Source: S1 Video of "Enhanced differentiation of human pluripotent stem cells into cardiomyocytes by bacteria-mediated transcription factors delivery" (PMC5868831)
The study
The authors use an attenuated Pseudomonas aeruginosa strain (Δ8) whose type III secretion system injects transcription factors, as proteins, into human pluripotent stem cells. They test what five factors (GATA4, MEF2C, TBX5, ESRRG and MESP1, together GMTEM) do when delivered during a cardiomyocyte differentiation protocol (activin A for 24 h, BMP4 for 4 days, then medium without added cytokines).

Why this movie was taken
It documents the live state of a culture derived from human embryonic stem cells (line RUES2) on day 14 of the protocol, with GMTEM delivered on day 5. A companion movie shows the culture derived from induced pluripotent stem cells. Single panel, apparently transmitted light with a yellow cast; no fluorescent marker is mentioned, so colour reports nothing specific. Scale bar 200 µm. No clock is printed, and frame interval and playback speed are not stated. The "Screencast-O-Matic.com" text is a screen-recording watermark.

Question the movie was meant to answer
On day 14, do the cells in this culture show any movement, and if so, where in the field and with what pattern over time?

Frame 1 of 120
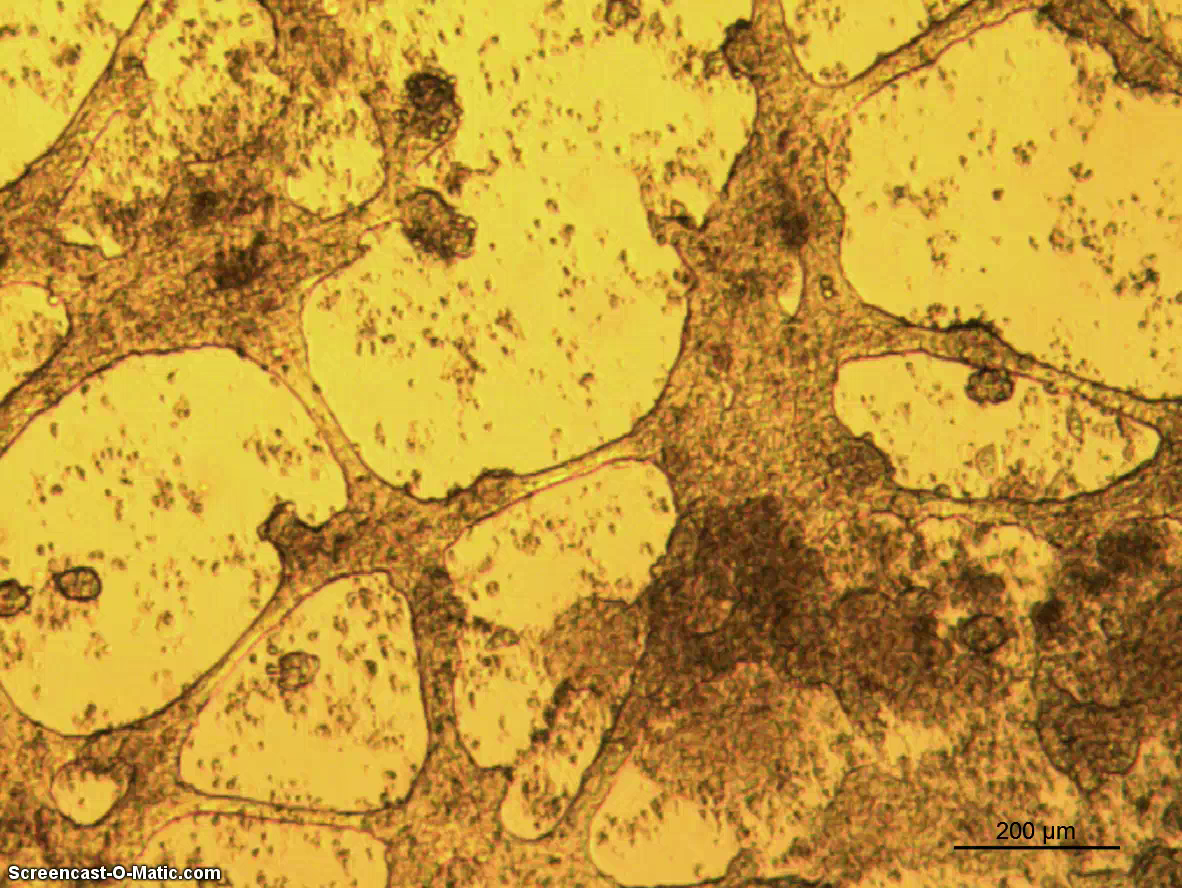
These human embryonic stem cells, 14 days into cardiac differentiation, have organised into a connected tissue: multilayered sheets joined by narrower cords around openings that hold only scattered small cells or debris. Activin A and BMP4 push pluripotent cells toward mesoderm and then cardiac progenitors. On day 5 the bacterial injection system added GMTEM as proteins, a temporary pulse meant to reinforce the cardiac gene programme without inserting genes.

In cardiomyocytes generally, an action potential admits calcium, which triggers more release from the sarcoplasmic reticulum and makes sarcomeres shorten; gap junctions pass the excitation on, so coupled cells beat together. The movie tests whether these cells move, and whether any movement is local, shared or rhythmic.

For now the tissue can be judged only by its architecture. The smooth, inward-curving borders of the openings and the taut cords between them suggest that the sheet has pulled itself together under tension, probably through actomyosin, which non-muscle cells also generate. Cells are piled thickest in the dense region below the elongated opening in the close-up, and a few compact, rounded clusters sit within or beside the openings. With no marker, the frame cannot identify cardiomyocytes, and one still cannot reveal beating.

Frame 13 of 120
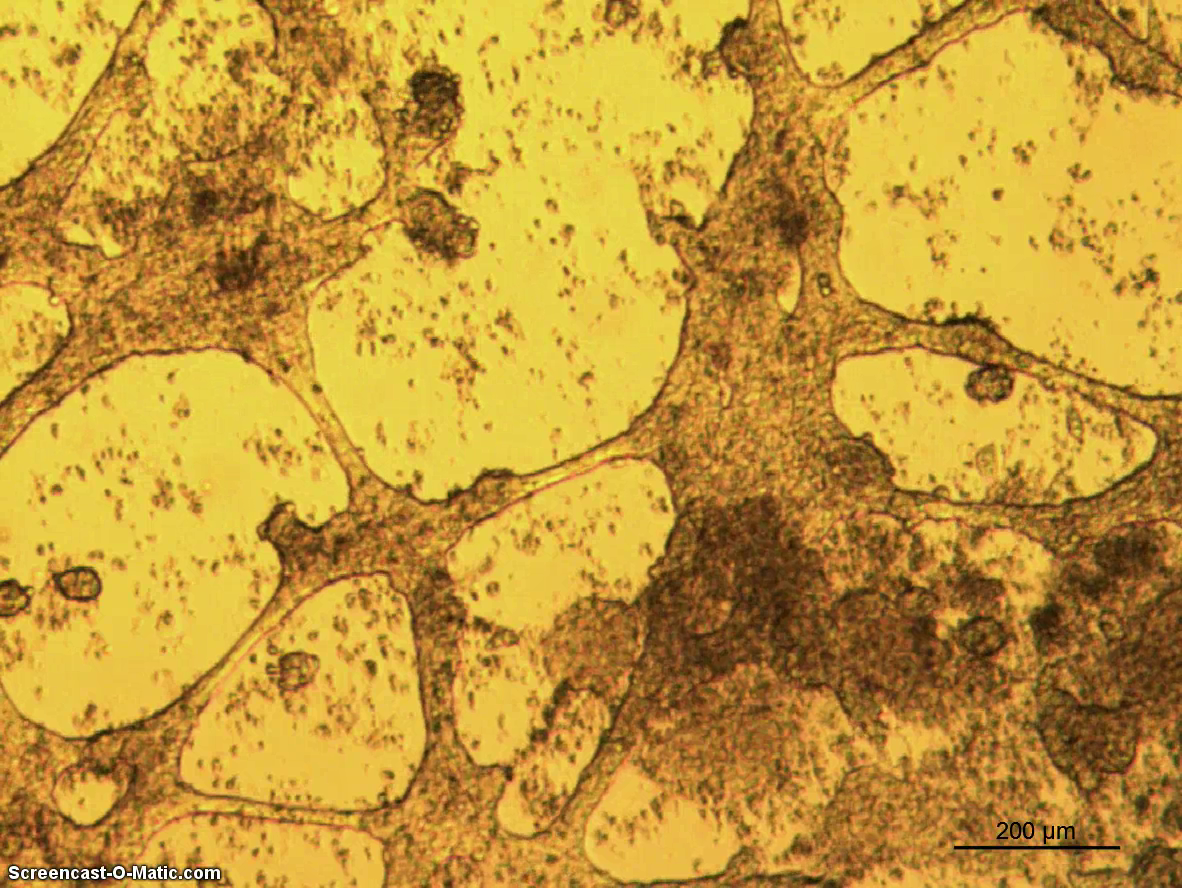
The tissue makes its first visible movement, spreading over about five frames as if an excitable population had begun to contract. The first eight frames are nearly repeated stills, so they say little about how long it rested. At frame 9 cells near the tapered tip of the elongated opening, and at the field's upper corners, shift by about 2 µm; by frame 11 the cord left of the large central opening has joined.

By frame 13 that cord has swung inward by about 5–7 µm with its attached clusters, while the opening's opposite border has moved only about 1 µm. The elongated opening's upper margin moves outward by about 5 µm as its tip pulls in. Loose cells and debris shift by less than 1 µm, so this is tissue deformation, not stage drift.

Movement starts at several separated places at once, so excitation was probably widespread, or arrived from outside the field. Active shortening and passive pull cannot be separated. A cardiomyocyte twitch is the likely cause, but playback speed is unknown and one shift is not yet a beat.

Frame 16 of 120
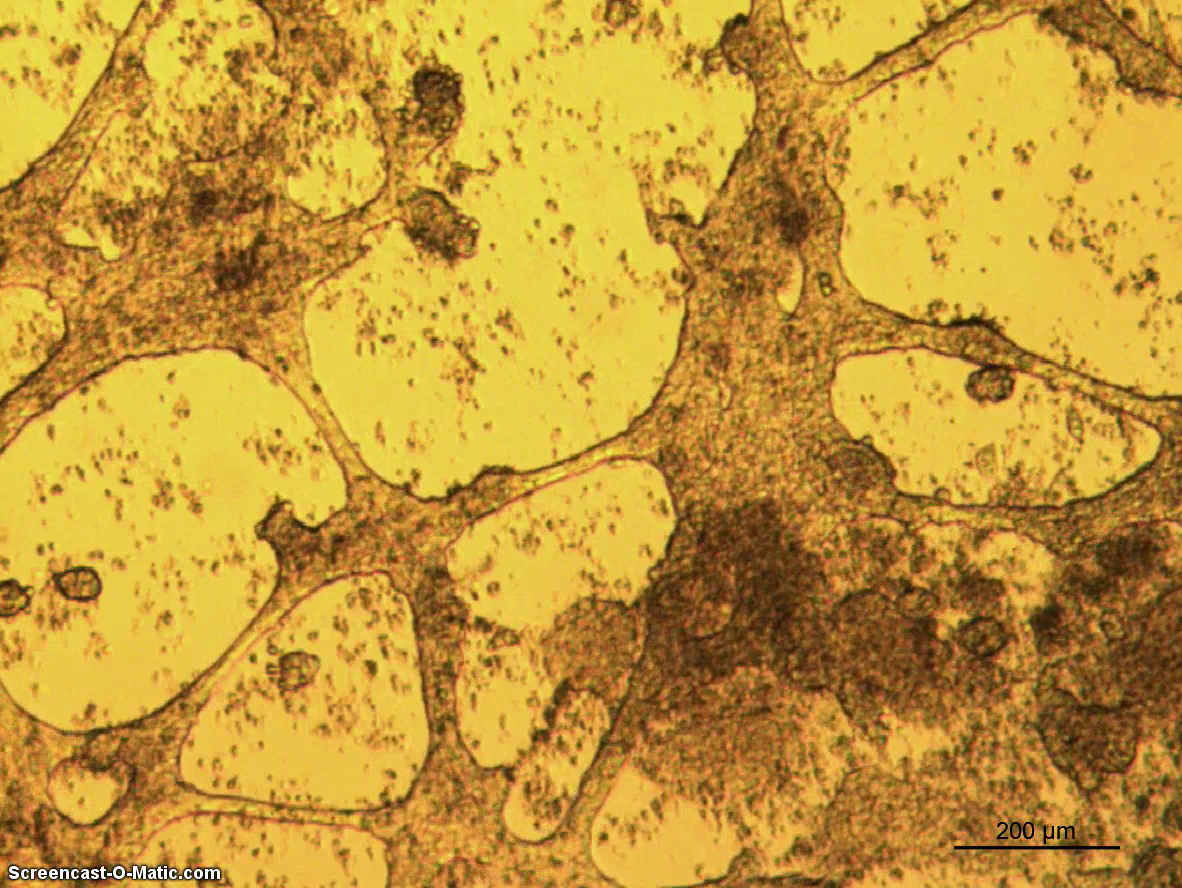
The contraction now passes from one part of the network to another. The tissue holds its first deformed shape through frame 14; then the cord left of the large central opening gives back most of its 5–7 µm inward swing and the elongated opening's tip extends again. Meanwhile other tissue is only starting to move: the dense region is drawn about 4 µm farther toward the lower part of the field, the elongated opening's lower margin follows it, the upper right border starts upward and the outer edge of the small lower-left opening is pulled outward. Total displacement therefore does not fall, and loose cells stay put.

The left cord is probably relaxing, as SERCA and the sodium–calcium exchanger clear calcium in cardiomyocytes generally, or it may be pulled back by later, stronger neighbours. In pluripotent-cell-derived cardiomyocyte sheets on rigid surfaces, different areas shorten and stretch in several phases within one beat, even when their action potentials match (PMC9299844), so this order need not mean slow conduction.

The reversal argues against one-way actomyosin tightening, but one cycle still does not show rhythm.

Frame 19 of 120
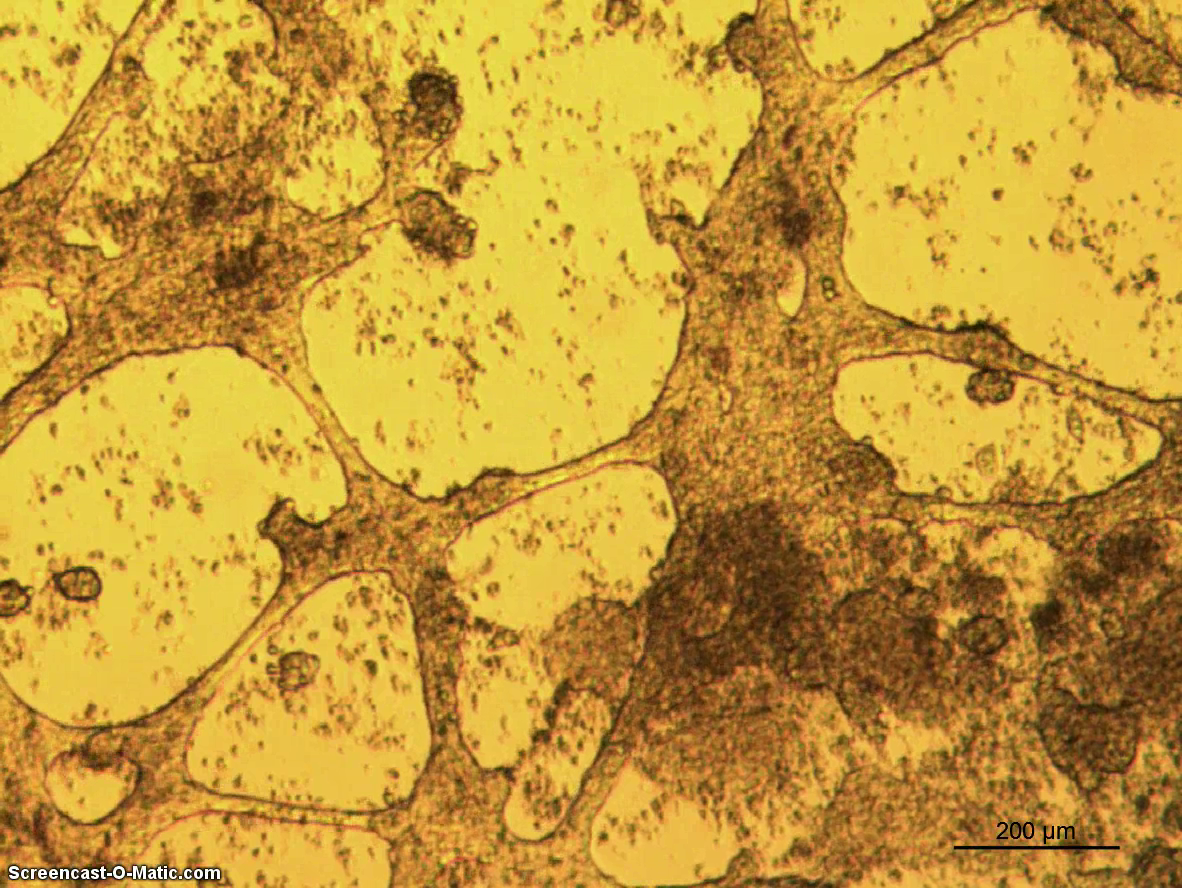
The first beat reaches its greatest deformation at frame 17 and then starts to release. The lower-left tissue is pulled away from the small rounded opening on both sides, so the opening widens by roughly 15–20% and the floor of its large neighbour rises by about 6 µm or more. The dense region reaches about 7 µm of displacement while the junction above the upper right border moves about 5–6 µm the other way, stretching the column of tissue between them by roughly 3%. Frame 18 repeats frame 17; by frame 19 the dense region is returning, while the inner edge of the small opening and the triangle's left corner are only now at their farthest.

The elongated opening's upper margin drops back by about 6 µm, and its neighbouring compact cluster by about 2 µm, so that cluster is partly coupled to the cord.

The dense region's lower part hardly moves, so the region compacts by about 2%. Its cells could be shortening while the thinner column is stretched. Late activation or a late win in a tug-of-war could each produce this second phase.

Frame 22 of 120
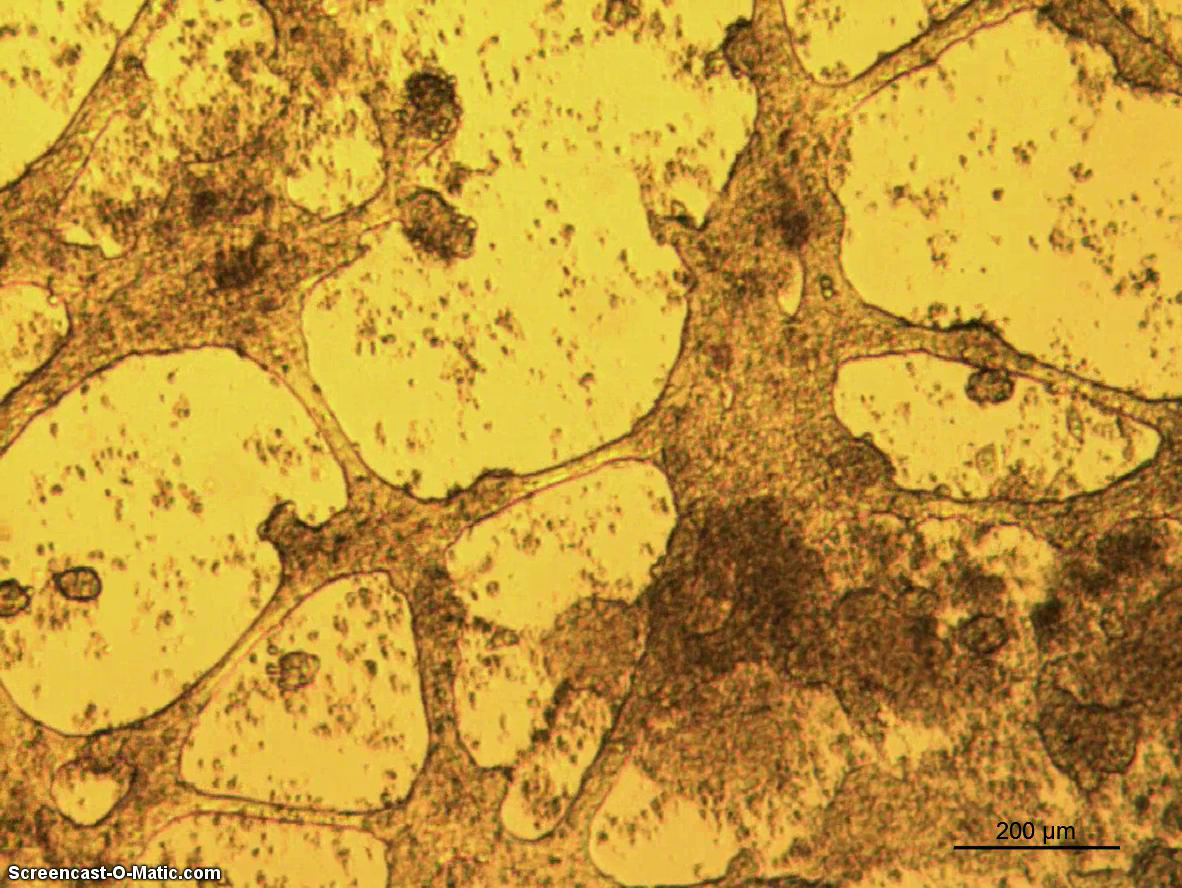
The tissue now relaxes fully from its first beat; every tracked part is within about 1 µm of its resting place by frame 22. The junction above the upper right border gives back about 6 µm, the dense region about 4 µm and the elongated opening's lower margin a similar amount. Recoil is largest in frames 20 and 21 and then slows.

The clearest return is at the lower left: the small rounded opening narrows by about 10% as its stretched rim closes in, and the borders of its two larger neighbours move back by about 7–10 µm. This looks like gathering, but it restores the shape the tissue had before the beat. Loose clusters stay put.

The whole cycle has taken about 13 frames. In cardiomyocytes generally, calcium clearance lets crossbridges detach, and titin and matrix then restore length; viscous drag in the cords probably gives the slow tail. A single completed cycle is what a beat would look like, but it still needs to be repeated.

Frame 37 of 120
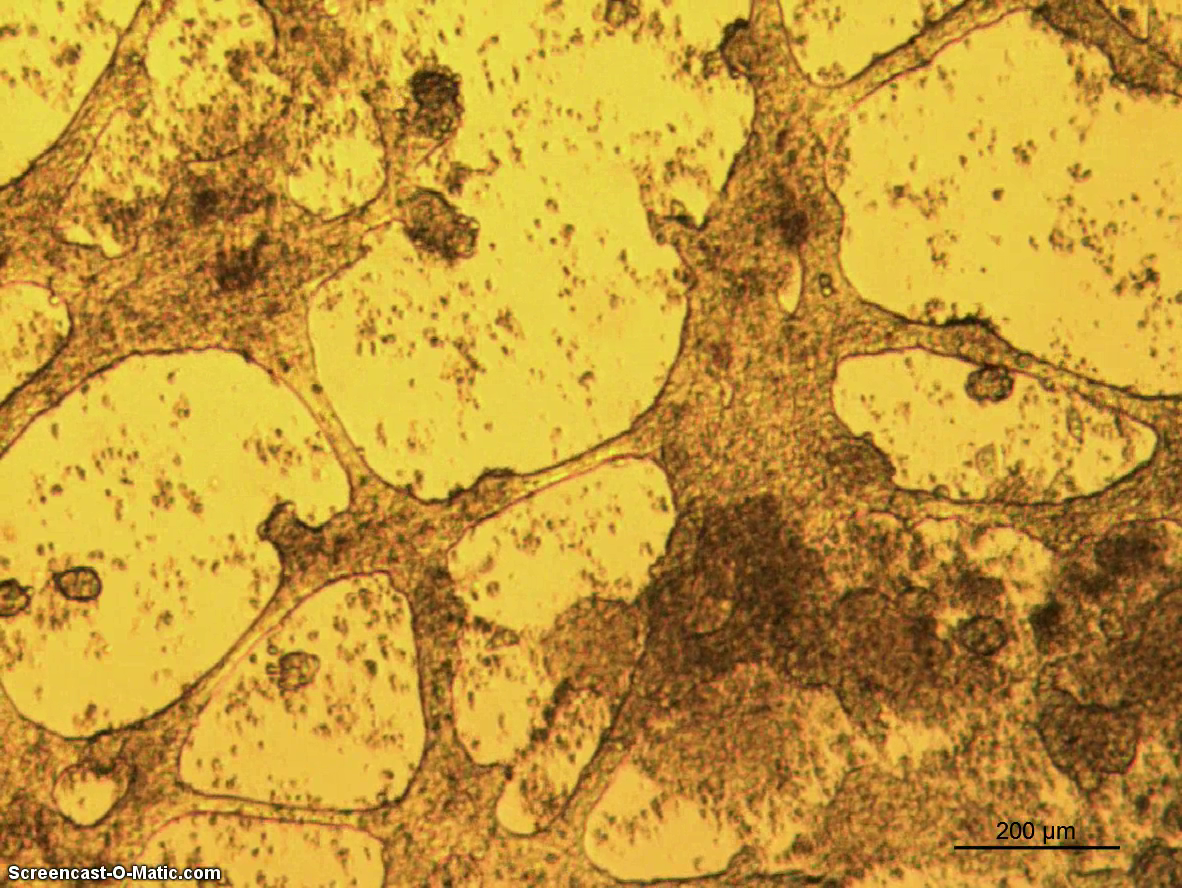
The tissue rests until about frame 33, then contracts for a second time. Most of the early movement appears in a single step between frames 34 and 35, probably because the recording skipped frames, and it is still building at frame 37. It repeats the first beat's opening pattern: the cord left of the large central opening swings inward by about 7 µm, the elongated opening's upper margin moves outward by about 4 µm as its tip pulls in, and the lower end of the triangle's right border moves the other way by about 3 µm. Loose cells stay put.

The same cords move the same way from the same resting shape, which strongly favours a stable set of coupled contractile cells being re-excited. The dense region and the lower left have hardly moved, as at the same stage of the first beat.

This onset comes about 24–25 frames after the first, so the tissue spends roughly half of each cycle at rest. Stem-cell-derived cardiomyocytes commonly pace themselves through HCN current and calcium cycling, a probable driver here. One interval cannot establish rhythm.

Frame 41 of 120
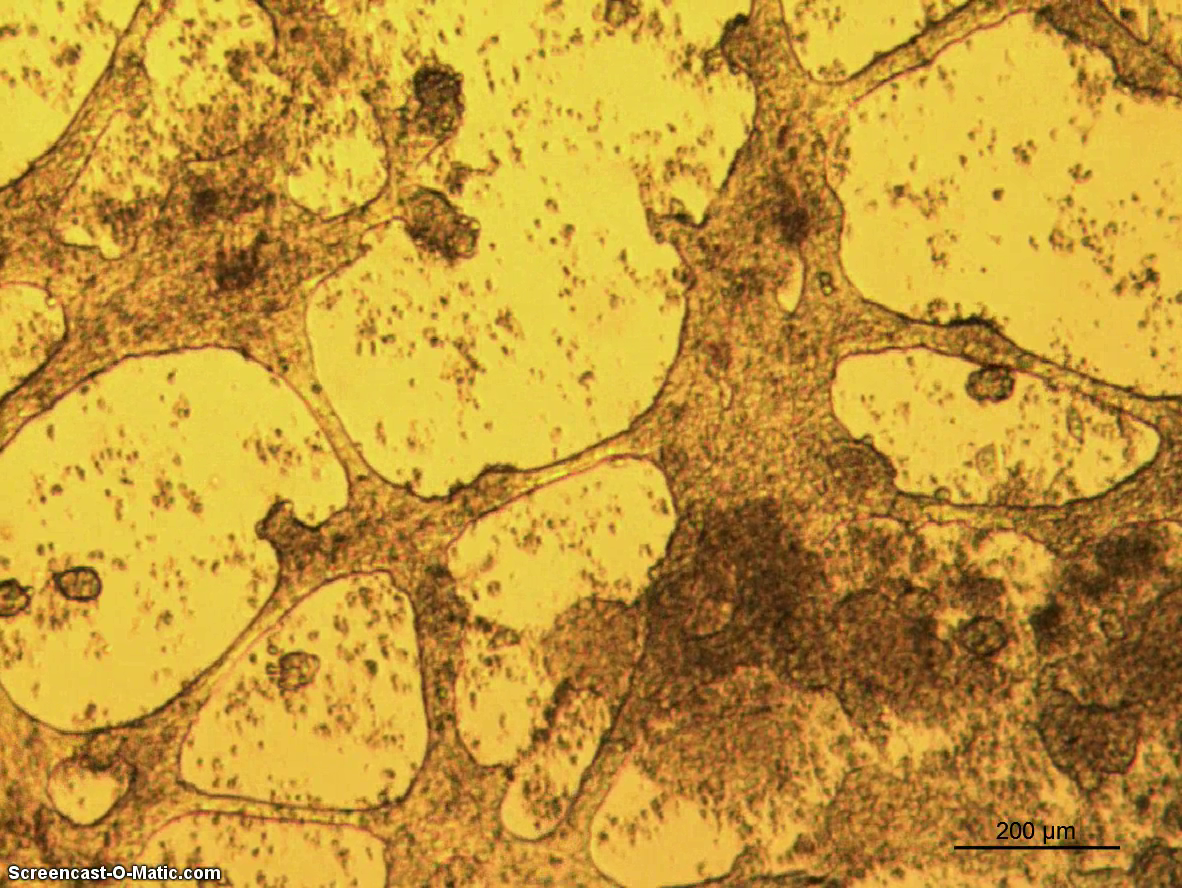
The second beat passes from its first phase into its second. The tissue keeps its early shape through about frame 39. By frame 41 the cord left of the large central opening has moved back outward by roughly 4 µm and the elongated opening's tip is extending, but its upper margin is still fully displaced and its lower margin has moved about 4 µm farther out.

The dense region has now been drawn about 4 µm toward the lower part of the field, the upper right border has started upward by about 3 µm, and at the lower left the floor of the large opening rises as the small rounded opening is pulled wider, its outer edge moving about 8 µm. Loose cells stay put.

This hand-over repeats the first beat, so it is part of each contraction rather than random local movement. The left cord may be losing active force while other cells go on shortening, or they may simply overpower it. Calcium reaching the second group later would look much the same, and the frames cannot tell these apart.

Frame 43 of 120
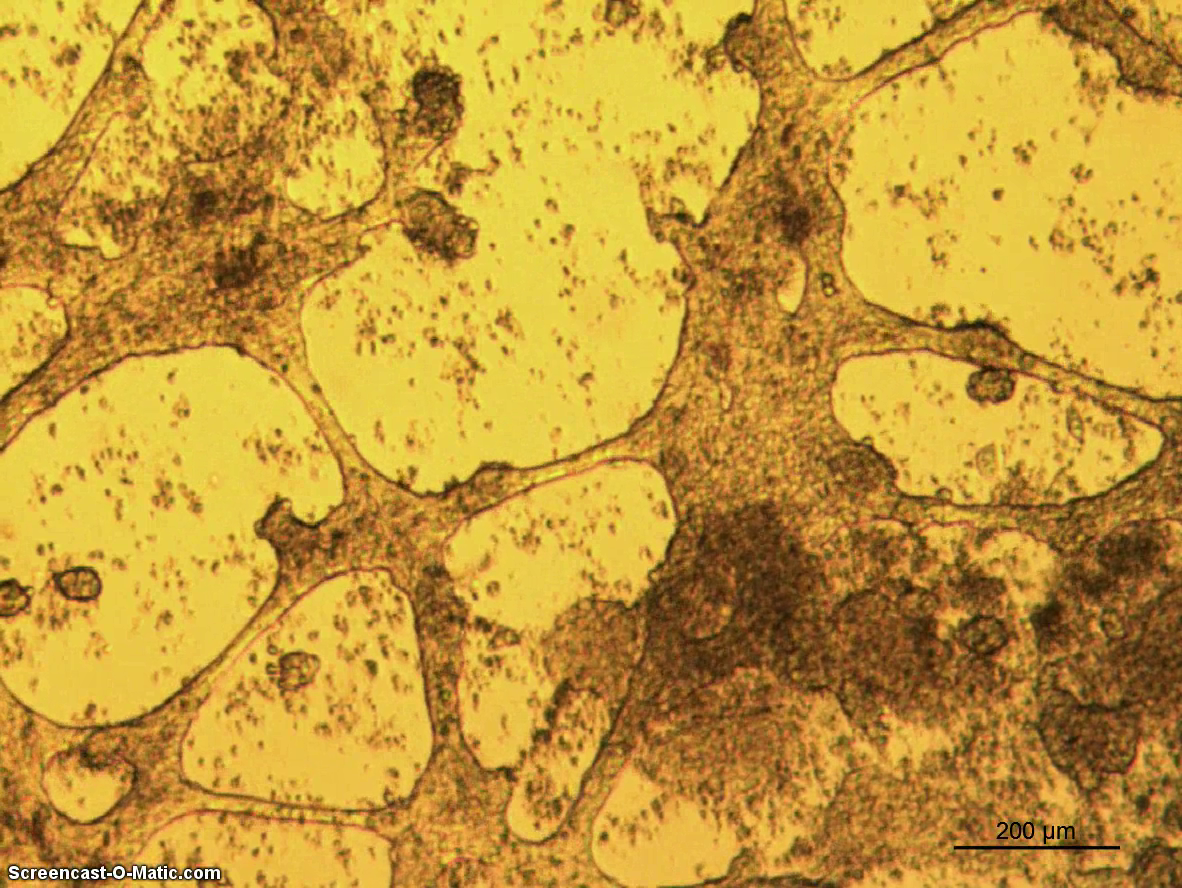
The second beat reaches its greatest deformation here. By frame 43 the dense region has moved about 7 µm from rest, clearly taking part in the beat; its upper part descends while its lower part barely shifts, so the mass is compacted by about 2%. The column above is stretched between it and the junction over the upper right border, which moves about 5–6 µm the other way.

The left cord of the large central opening moves outward past its resting place at its lower end, and the floor of the large lower-left opening rises by another 5–6 µm. The small rounded opening stays about 15% wider than at rest. The vertical cord beside the triangle tilts: its lower end moves right by about 6 µm while its upper end moves slightly left. The elongated opening's upper margin drops by about 3 µm.

The dense region therefore cannot be dismissed as non-contractile. Active shortening there fits its compaction, although its neighbours could also push it down. The overshoot of the left cord shows that it is being pulled, not just relaxing.

